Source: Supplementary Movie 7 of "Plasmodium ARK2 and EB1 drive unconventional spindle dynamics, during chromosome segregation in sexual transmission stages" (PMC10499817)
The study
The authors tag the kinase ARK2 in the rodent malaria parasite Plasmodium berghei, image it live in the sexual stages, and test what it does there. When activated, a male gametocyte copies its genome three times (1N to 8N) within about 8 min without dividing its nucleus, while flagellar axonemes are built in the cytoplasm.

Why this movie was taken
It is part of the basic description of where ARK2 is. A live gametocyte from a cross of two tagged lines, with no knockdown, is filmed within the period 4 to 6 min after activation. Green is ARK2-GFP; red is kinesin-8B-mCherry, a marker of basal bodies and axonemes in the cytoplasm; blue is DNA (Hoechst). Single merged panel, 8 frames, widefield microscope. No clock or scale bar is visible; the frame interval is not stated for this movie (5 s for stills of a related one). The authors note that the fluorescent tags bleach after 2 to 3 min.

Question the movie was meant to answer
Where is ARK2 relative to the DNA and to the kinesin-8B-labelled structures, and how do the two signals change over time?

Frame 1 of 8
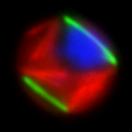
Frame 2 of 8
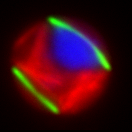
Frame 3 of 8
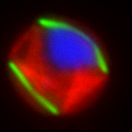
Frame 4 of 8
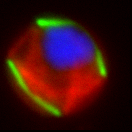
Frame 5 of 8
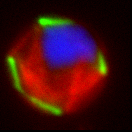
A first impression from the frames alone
Spindle elongation is one-sided: poles joined by the strongest kinesin-8B bundle move least. Seen: relative to the cell outline, the two poles flanking the weaker kinesin-8B region slide toward each other along the edge, and their gap narrows by roughly a third by eye. The gap bridged by the thick kinesin-8B bundle narrows much less, and the second spindle's pole there barely moves around the edge. Movement in opposite directions argues against in-plane rotation. Inference: axonemes attached to basal bodies may act as struts or anchors, so the cytoplasmic flagellar apparatus biases which pole the spindle can push. This would be mechanical feedback from flagellum assembly on mitosis, beyond simple coupling of the two.

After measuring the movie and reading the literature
Two spindles' poles converge on one side
As two spindles lengthen inside a malaria male cell, the gap between their ends closed clearly more on one side in two of three filmed cells, but in the one cell with labelled flagellar bundles the bundles do not explain it: one of the two poles that moves most also sits at a bright bundle.

Limits first. The tests that would settle the cause, pole tracks in depth, many cells, and cells without axonemes, cannot be run on these files. The axoneme link rests on one cell and four poles, and one of the four contradicts it.

In this cell two spindles lie near opposite edges of a round male gametocyte. As they lengthen, the gaps between neighbouring poles of different spindles close unequally. The gap with weaker kinesin-8B goes from 72.4 to 49.8 px over frames 1-5 (-31%), the gap bridged by the thick bundle from 67.6 to 60.3 px (-11%), while cell radius stays near 50 px. Tip error gives about 2 px on each change. Poles A and C move 21 and 25 degrees toward each other, B 11 and D almost none. The first reader's estimates by eye were right.

The causal reading does not hold up. If a bright axoneme bundle held a pole still, C should be held: its local red (65-78) matches D's (71-73) and exceeds B's (47-60), and its bundle is nearly as bright as the B-D one. Yet C moves most. In favour of anchoring, the lower-right bundle and pole D stay nearly fixed. A published kinesin-8B knockout without axonemes shows no effect on mitosis, though pole asymmetry was not measured in the passages read.

Simpler causes suffice. Two spindles lengthening along a perimeter of fixed size must bring poles together, and an initial tilt makes it uneven (inference). In Movie 2, ARK2-GFP without axoneme label, one gap halves (68.6 to 33.4 px) while the other dips to 55.1 and returns to 67.0 px. Its gaps began nearly equal, so gap size alone does not choose the side. The EB1 movie shows only a weak version, about 8 px on one side. So 2 of 3 two-spindle cells show it clearly.

Depth remains open. C starts at 0.86 of the radius, the nucleus shifts about 12 px, and a red streak moves inward while the spindle beside it moves outward. A rolled-sphere model fits the poles, but 12 of 30 scrambled sets fit as well. A rigid 40 degree roll would have moved the lower-right bundle 15-25 px; it did not. Partial turning is not excluded.

The paper prints this cell as stills in Supplementary Fig. 4D; passages read describe only marker non-overlap and coordination. The nearest paper describes the pole and basal body link. What is left as new is the unequal closing itself, seen in few cells and probably ordinary geometry; the strut idea is not supported.

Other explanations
1. Thick axoneme bundles anchor poles B and D (first reader). For: red is 1.5-1.9x stronger across B-D, that bundle and D hardly move. Against: C moves most despite bright red. 1 cell, 4 poles, no perturbation. About 0.08.
2. Whole-cell roll plus symmetric elongation. For: a 35-41 deg roll fits poles to 0.7-1.3 px at Rp 51, against 5.0 px for in-plane rotation only. Against: 12 of 30 scrambled displacement sets also fit below 1 px; fits are worse at Rp 49 (1.9-3.4 px); lower-right red moves 0-2 px per step where the fit predicts 15-25 px in total. A rigid roll of that size is disfavoured; partial turning of cell contents or nucleus is not excluded. About 0.27 as main cause.
3. In-plane rotation, drift or tracking error. Rejected: cell-centred frame, A and C move oppositely, error near 2 px. About 0.03.

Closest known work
All opened as passages, not in full.
Nearest: PMC8789139: one bipartite MTOC links each spindle pole with its basal bodies; in SRPK1 knockout they do not segregate. Same physical link; no one-sided pole motion in passages read.
PMC6696982: kinesin-8B knockout lacks axonemes, has fewer basal bodies, no effect on mitosis; a video shows kinesin-8B tetrads moving apart. Speaks against a need for axonemes; pole asymmetry not measured in passages read.
PMC9098390: SAS4 basal bodies coordinated with mitosis.
PMC12092005: SUN1-ALLAN coordinates the two MTOC halves.
PMC7340582: kinetochore bridges arch round the nucleus; later rounds not synchronous.
PMC10199041: EB1 spindles next to spindle pole and basal body.
Source PMC10499817: same cell in stills.
Left as new: only the measured unequal closing of the gaps. Searches 21-23 and 33-35 gave no paper on axonemes biasing pole motion here.

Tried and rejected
Roll-plus-symmetric-elongation fit: failed its own control (12 of 30 scrambled sets below 1 px), so not used as evidence. Phase correlation of red patches including the static cell edge was replaced by masked template matching; a known shift was recovered exactly in 3 boxes and within 1 px in the fourth. Matches for fast-changing patches (UL, LL, frames 1-2, scores 0.62-0.68, one near the search limit) are not trusted. Automatic tips in Movie 2 frames 11-14 and the first Movie 12 tips failed and were discarded; Movie 12 was redone by connected parts.

